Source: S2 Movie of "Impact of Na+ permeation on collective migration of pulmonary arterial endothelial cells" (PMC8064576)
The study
The authors grow confluent monolayers of rat pulmonary artery endothelial cells (PAECs), open a cell-free area by scratching or by removing a barrier, and test what the entry of extracellular sodium does in the collective migration that follows, using sodium-free medium, channel inhibitors and gene silencing.

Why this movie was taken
It is the sodium-free condition of a pair; a companion movie shows the same assay in regular sodium-containing medium. Wild-type PAECs were scratched with a pipette tip, rinsed, and kept in DMEM in which sodium salts were replaced by choline salts (label "Choline"), with 2% serum, at 37°C and 5% CO2. Single-panel phase contrast, no fluorescent marker; the scratch is the vertical cell-free strip between two cell sheets. One frame every 10 min for 24 h; clock printed as h:min:s. Scale bar 50 µm. The caption gives a 20× objective, while the methods give 10× for time-lapse imaging.

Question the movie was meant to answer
How do the cells at the wound edge and within the monolayer behave over 24 h after scratching when extracellular sodium is absent?

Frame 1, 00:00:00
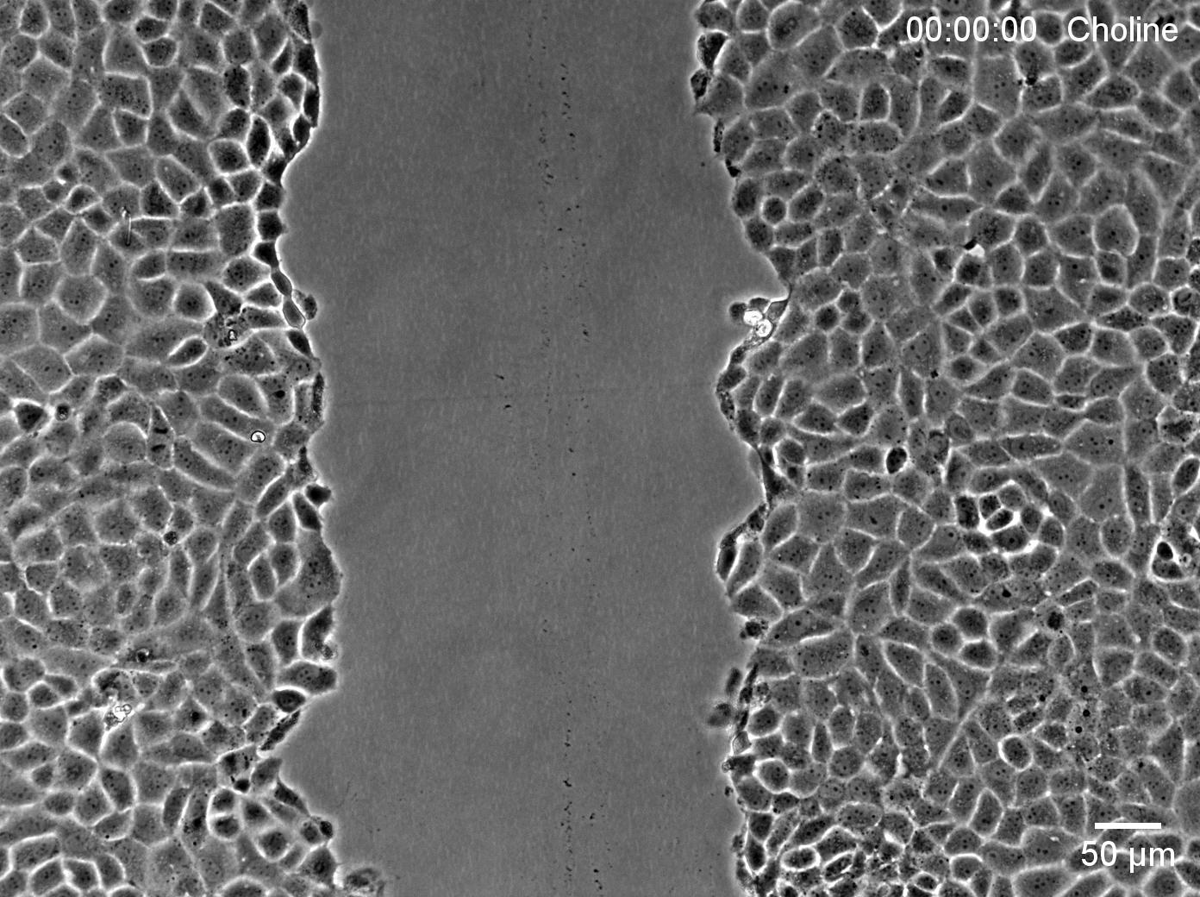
Pulmonary artery endothelial cells line the vessel as a single sheet, held together by cadherin-based junctions and anchored to the matrix below. When such a sheet is wounded, edge cells normally push Rac- and actin-driven lamellipodia into the free space, and followers, coupled through junctions, stretch and move behind them.

Here choline replaces the sodium salts, roughly preserving osmolarity while removing most of the inward sodium gradient. That should curtail sodium entry through channels, but also impair sodium–proton exchange, sodium-coupled nutrient uptake and calcium extrusion by sodium–calcium exchange, so any change in migration could have several causes. Serum probably leaves a little sodium.

At time zero the sheets are still intact behind the cut: the cells fit together as a confluent cobblestone, with phase-bright borders and nuclei with dark nucleoli. Packing varies, with small, tightly grouped cells among broader, flatter ones. The scratch has left a cell-free strip about 295 µm wide on average, ranging from roughly 250 to 350 µm and so many cell diameters across. Many margin cells are dark, narrow or retracted, and a few rounded cells cling there, probably from mechanical injury and lost neighbour tension. No broad lamellipodia are evident, so the edge has not visibly begun to advance.

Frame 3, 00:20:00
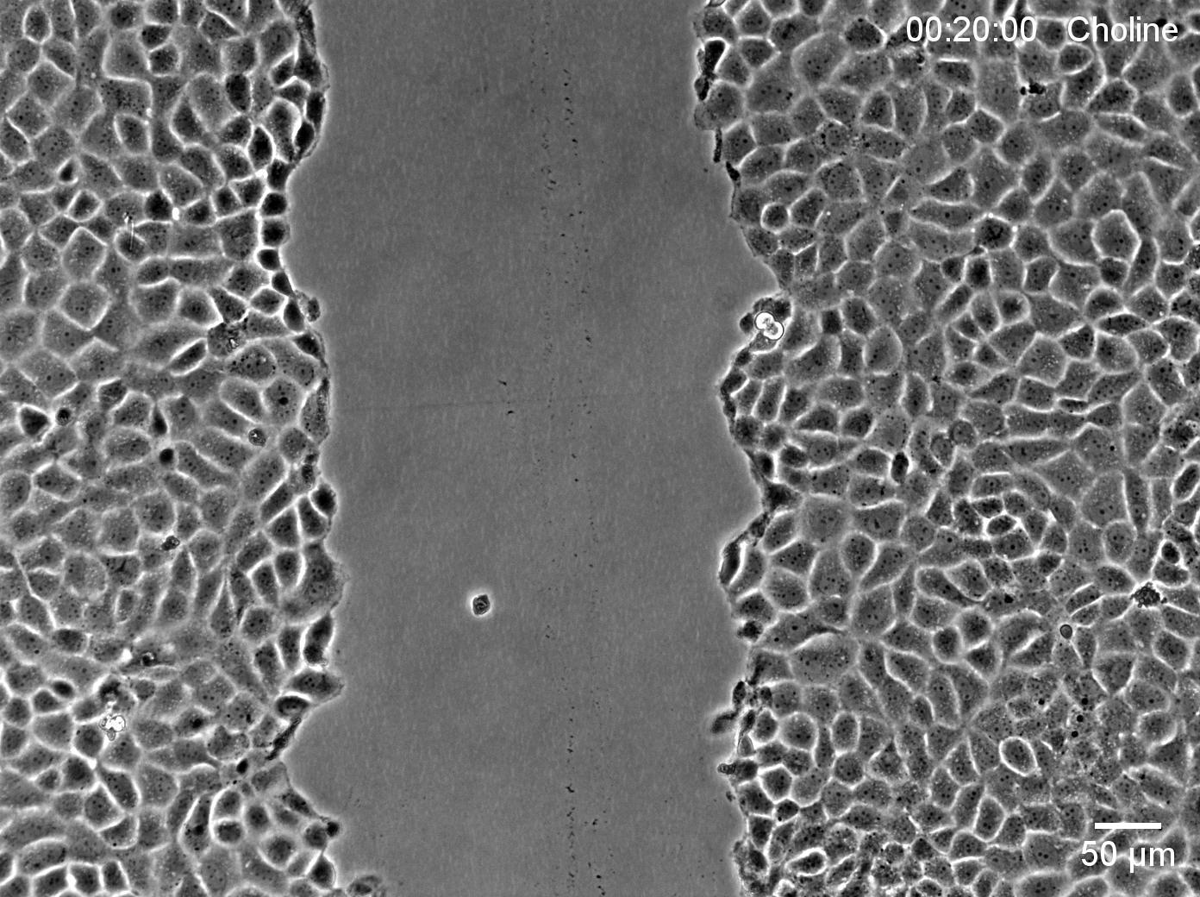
The endothelial sheets have barely begun to answer the wound: margin cells are adjusting shape locally, with no concerted advance. Along one margin, a formerly thin, dark cell has flattened to expose more granular cytoplasm, and a few neighbours show short, ragged fringes or points. These are probably early adhesion and actin-based spreading. Net edge displacement is close to the small stage drift shared by marks on the substrate, so 20 min is too soon to blame sodium removal; a lag is also common after scratching.

Behind that margin, a cell that had two parallel dark bars at time zero, consistent with anaphase chromatids, now appears as two compact, separate daughters. Cell division can therefore finish early in choline medium. Deep in the opposite sheet, far from the cut, one cell has broken into blebs by 00:20. This is probably the first apoptosis, and direct scratch injury is unlikely at that distance. Cell borders look brighter and some cells more compact, perhaps from slight contraction or volume loss, although a focus shift could do the same. The sheets remain confluent. The lone rounded cell now in the gap shows no spreading, and was probably shed and settled there.

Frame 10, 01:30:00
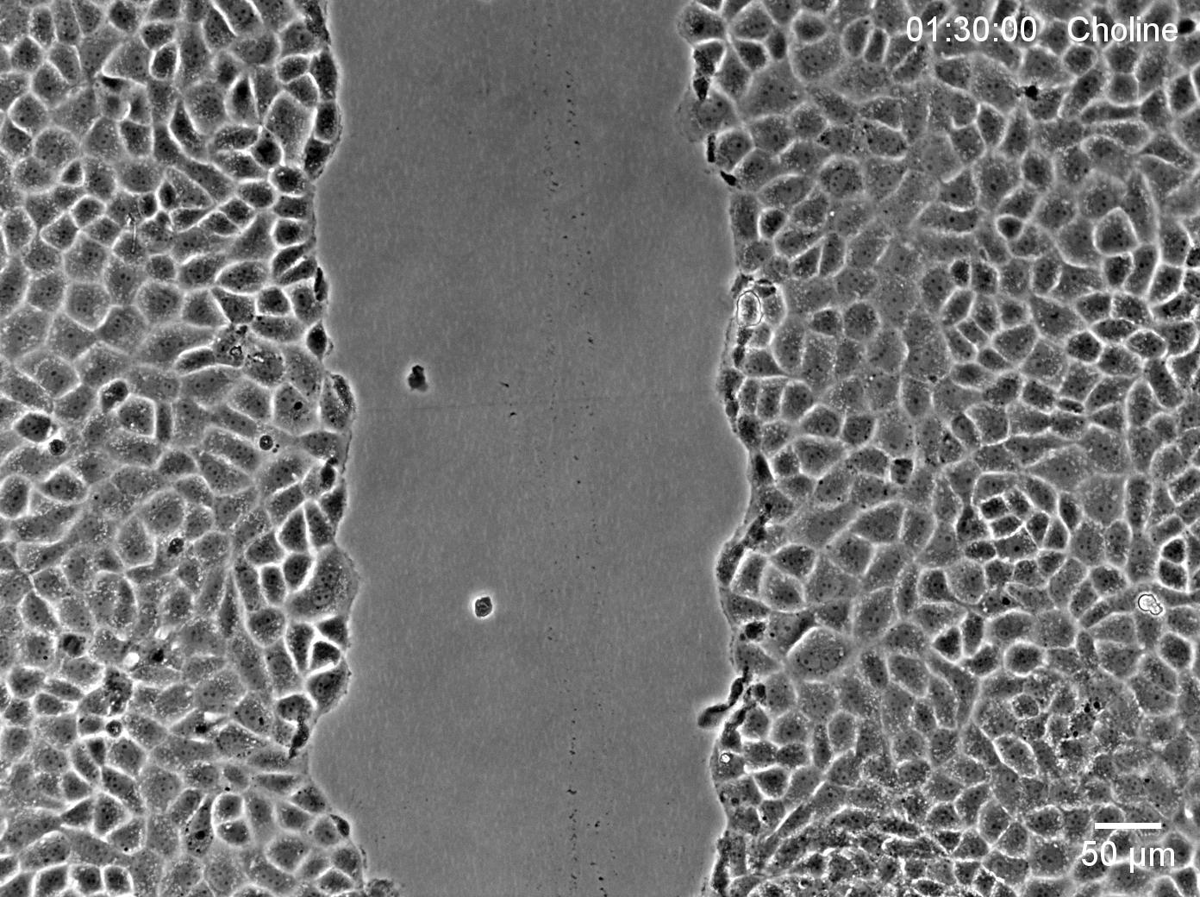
Both endothelial sheets have now begun to move into the wound, so low extracellular sodium has not blocked the start of collective migration. Both margins have gained about 10 µm on average since the scratch, beyond the small drift of marks on the substrate, so this is real advance.

Progress is uneven: recessed stretches catch up, by up to about 35 µm, while several projecting stretches barely move, leaving a straighter edge. Tension along actomyosin cables at concave edges can do this in other epithelia, but faster spreading in the recesses would fit as well.

In one recess, a file of small, compact margin cells moves forward with its neighbours, showing only narrow fringes and no broad lamellipodia. Intact junctions are probably keeping the row together, while cells behind spread and push, perhaps with basal protrusions hidden beneath neighbours. The sheets remain confluent, with no obvious leader cells. The deep cell that was blebbing at 00:20 is a bright sphere by 00:50 and stays in place, so cell death accompanies the advance from the start. The dark clump newly present in the gap shifts without spreading and is probably drifting debris, not a migrating cell.

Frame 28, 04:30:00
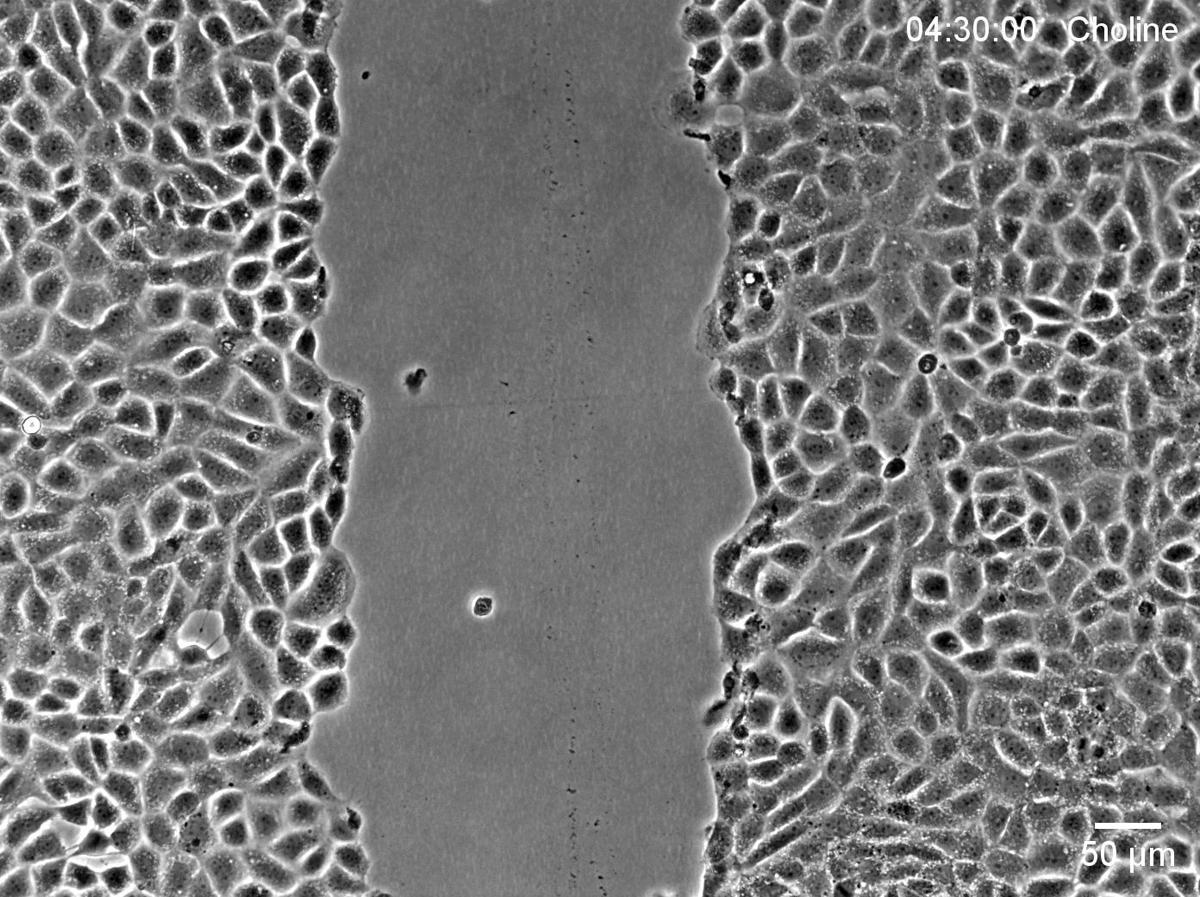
The sheets' early advance has largely stalled. Over three hours most of both margins stay within about 10 µm of their earlier position, so the first move looks more like local spreading than sustained migration. Exceptions are a few edge cells that extend pale, thin fringes up to about 25 µm, one beside a rounded margin cell that breaks down. Cells can therefore still protrude, but the sheet does not follow. The companion sodium movie also slows: by about 4 h roughly 90% of the starting gap remains open in both media, so this pause cannot be assigned to missing sodium.

Many cells are now darker, more compact and more brightly outlined, which suggests contraction or volume loss. Impaired calcium extrusion could raise actomyosin tension, and impaired sodium–proton exchange could slow protrusion; neither is tested here.

Within one sheet, a rounded cell divides and its daughters flatten within about an hour. Nearby, two cells bleb and shrink into dark bodies, probably by apoptosis; neighbours close the gap left around one of them. A pale opening in the opposite sheet may mark similar retraction.

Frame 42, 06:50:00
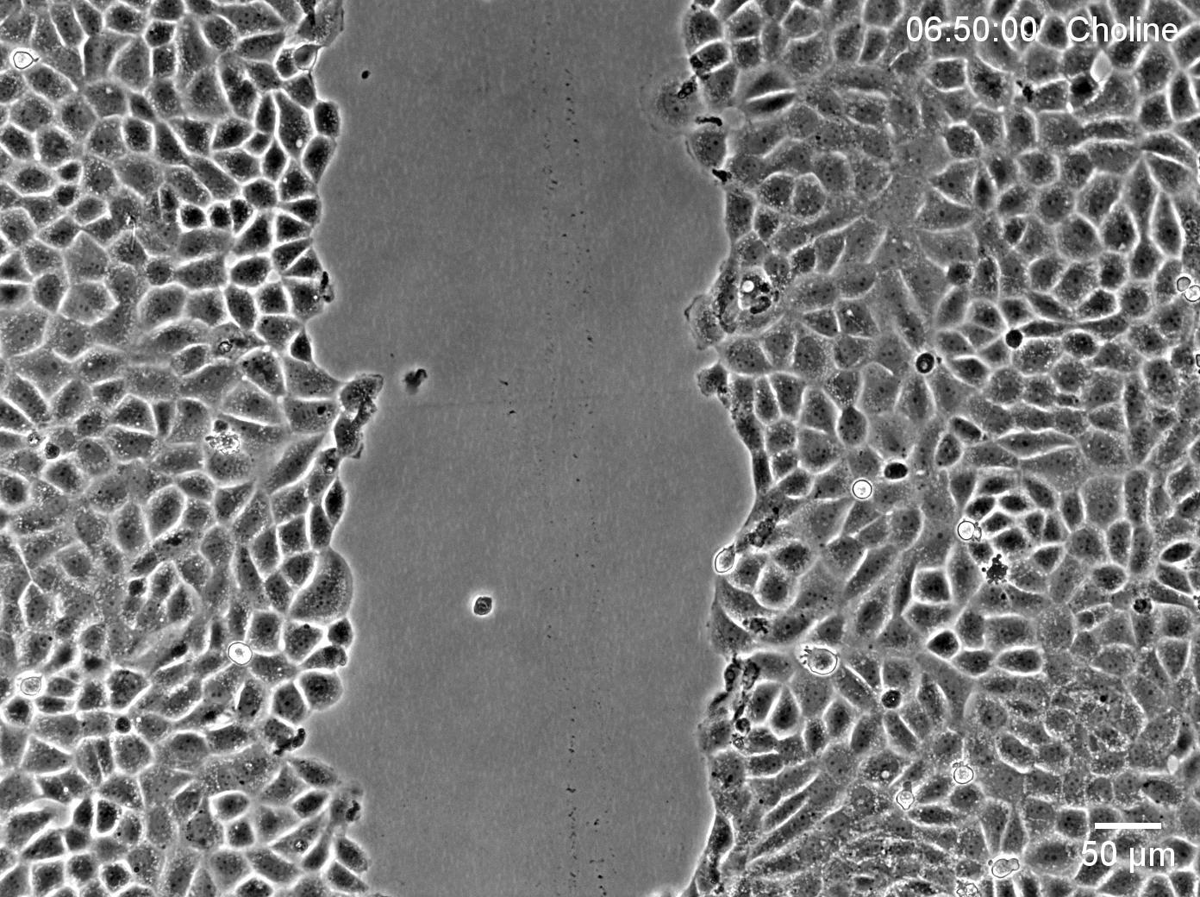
Cell death is now conspicuous in the endothelial sheets, while the wound edge remains nearly stalled. About 15 cells are blebbing or ballooned, many of them deep within the sheets, so direct scratch injury is an unlikely cause for most. The sodium companion shows about ten at the same time, so much of this early death may be baseline turnover.

Several follow one course: the cell darkens and blebs within about 10–20 min, then becomes a bright, thin-rimmed sphere. One such sphere persists for over an hour before collapsing into a dark remnant. This fits apoptosis followed by swelling and membrane failure.

Other cells take a different course and divide. Two in one sheet, one of them close behind the wound, round up dark within bright clefts and by about 06:10 have each become two daughters that spread again. A third is rounded in the same way at 06:50. Proliferation therefore continues in low sodium.

Neighbours still seal losses: the earlier pale opening has closed. Another, beside the dividing cell behind the opposite margin, enlarges and then closes as the daughters respread. Cells can therefore spread locally, yet at the wound only a few fringes and one spur gain about 10–15 µm.

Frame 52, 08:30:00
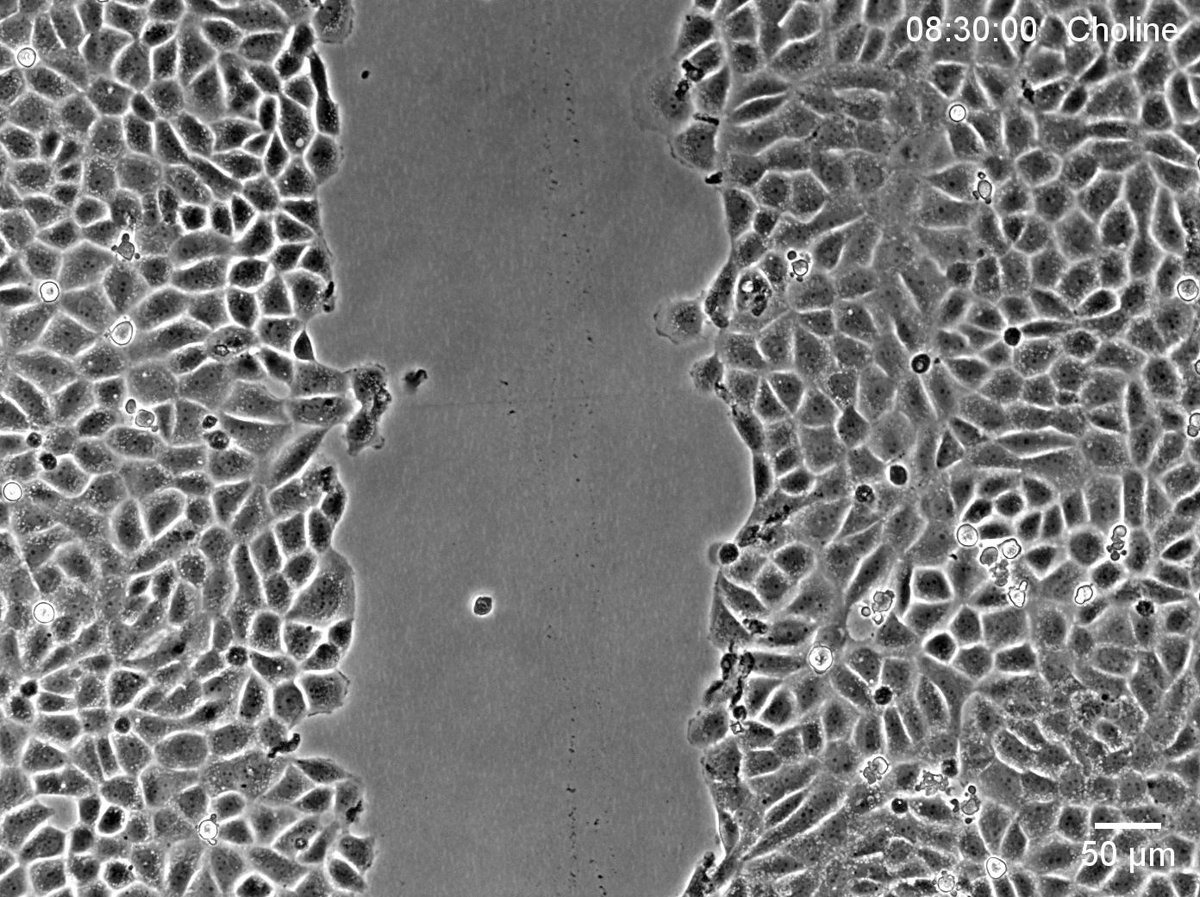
The endothelial sheets are losing cells faster: about 20–25 are now blebbing or ballooned, against about 15 before, with dark remnants besides. Deaths occur throughout both sheets, but one cluster builds beside the tightly packed small cells. There, a blebbing cell becomes a smooth sphere within about 30 min, and close neighbours bleb over the next 40 min. Shared local stress, such as crowding or poor ion balance, could explain this, as could signals or lost contacts from the first death.

Two spheres present at 06:50, one at the margin, stay round for over an hour before collapsing into dark remnants, again fitting swelling after apoptosis. By contrast, the dark cell already rounded within bright clefts at 06:50 splits into two daughters by 07:10, so division still offsets a little of the loss. Most lost cells leave little bare substrate, so survivors probably spread beneath or around them.

At the wound, one margin cell flattens and pushes a ragged lamellipodium about 25–30 µm forward, while most of its neighbours barely move. Protrusion machinery therefore still works in low sodium; what is missing is coordinated advance, perhaps because followers spend their spreading replacing dead neighbours.

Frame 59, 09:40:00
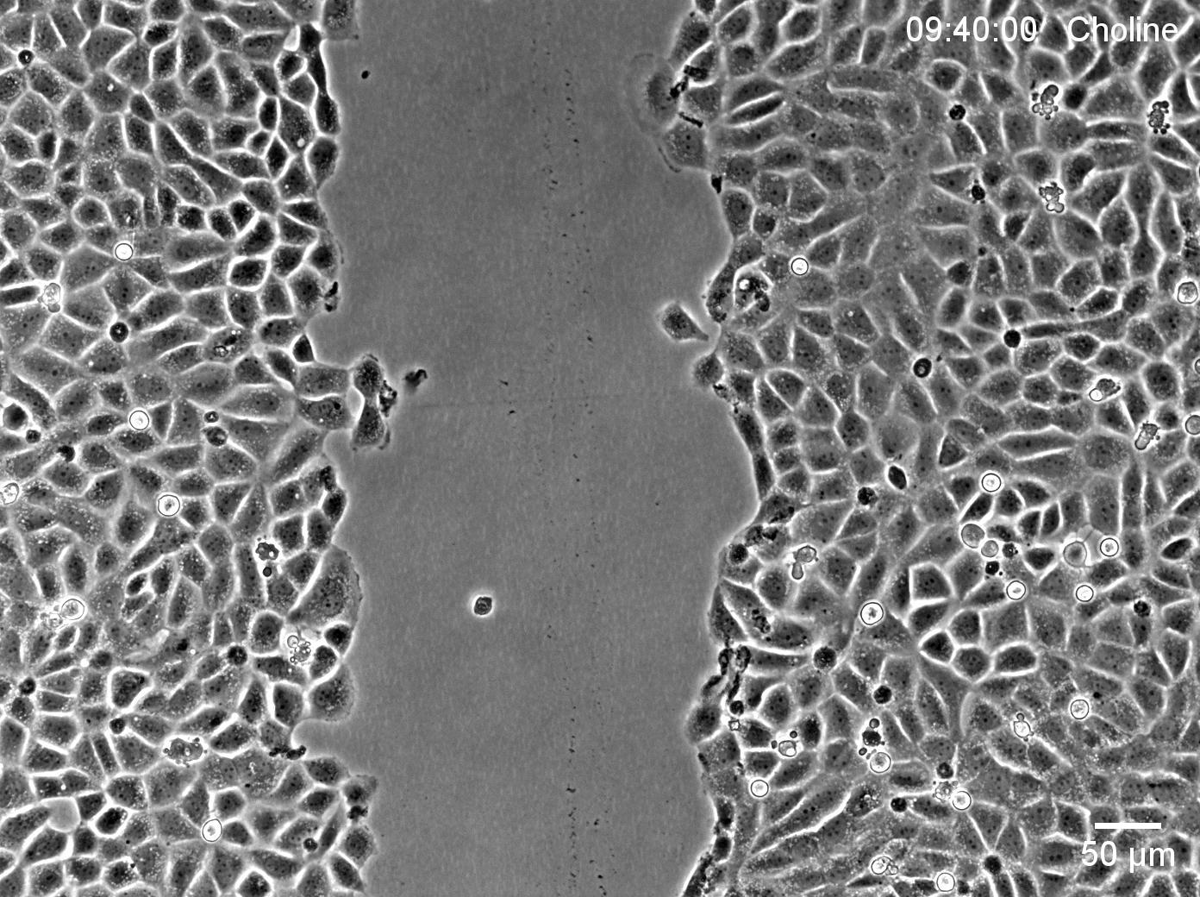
The endothelial sheets keep losing cells while the wound stays open: roughly 35 cells are now blebbing or ballooned, against 20–25 before. Death is spreading within the sheets. Beside the small-cell cluster, one cell condenses and blebs by 09:00 and is a smooth sphere by 09:40. Two cells in a granular patch begin blebbing by 08:40 and round up over the following hour, and new blebbing appears among previously intact cells farther from the wound. The repeated order suggests apoptotic contraction, then water entry as membrane control and ATP fail.

Neighbours can still repair: the pale gap around one blebbing cell closes as that cell rounds up.

At the wound, the margin cell that had pushed a broad lamellipodium withdraws it by about 09:00, and remains compact, barely joined to the sheet by a thin tail. Its protrusion therefore did not become traction for its followers, probably through weak adhesion, strong contraction or loosened junctions. Most other edge cells hold position.

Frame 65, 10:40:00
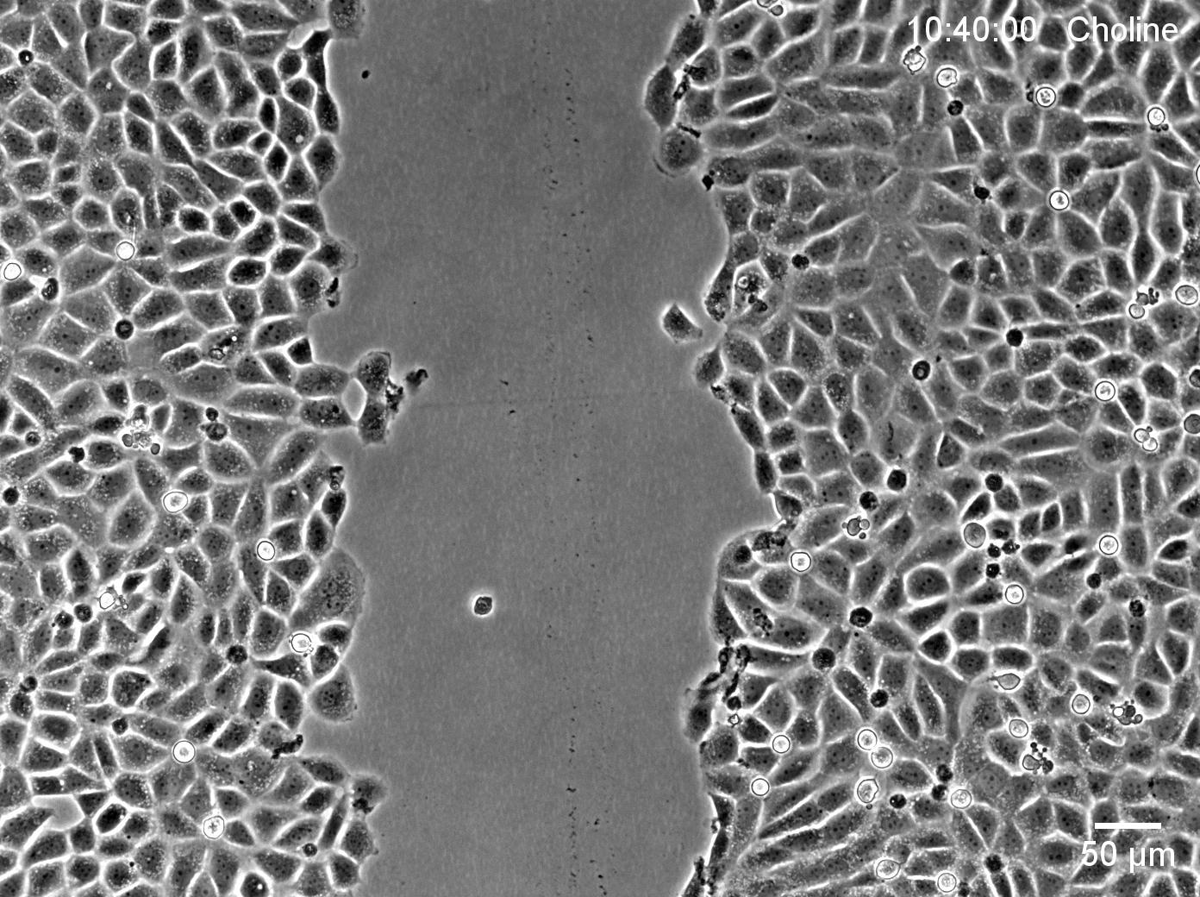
The endothelial sheets keep losing cells at a similar or slightly higher rate. About 35–40 cells are blebbing or ballooned, little changed from before, but only because new deaths replace spheres that collapse into dark remnants, so this count understates cumulative loss.

The steps differ in speed. In the granular patch, two cells condense around 10:20 and bleb within 10–20 min, and a darkened cell nearby at 09:50 is a sphere by about 10:20. Spheres may last an hour or more, yet one behind the margin crumples and darkens within 20 min. The long sphere phase suggests a membrane that still holds water; sudden rupture probably ends it, so swelling need not mean the membrane has already failed. Survivors still keep the sheets mostly continuous.

At the wound, most of both margins hold position, but one projecting stretch keeps creeping. Its front now averages about 35–40 µm ahead of the original cut, although one cell there withdraws its thin lamella and becomes darker and more compact. The cell parked in front of the neighbouring recess still leads no followers. Protrusion is therefore mostly unsustained, perhaps from contraction, weak adhesion or poor energy supply, but a cohesive cohort can still ratchet forward slowly.

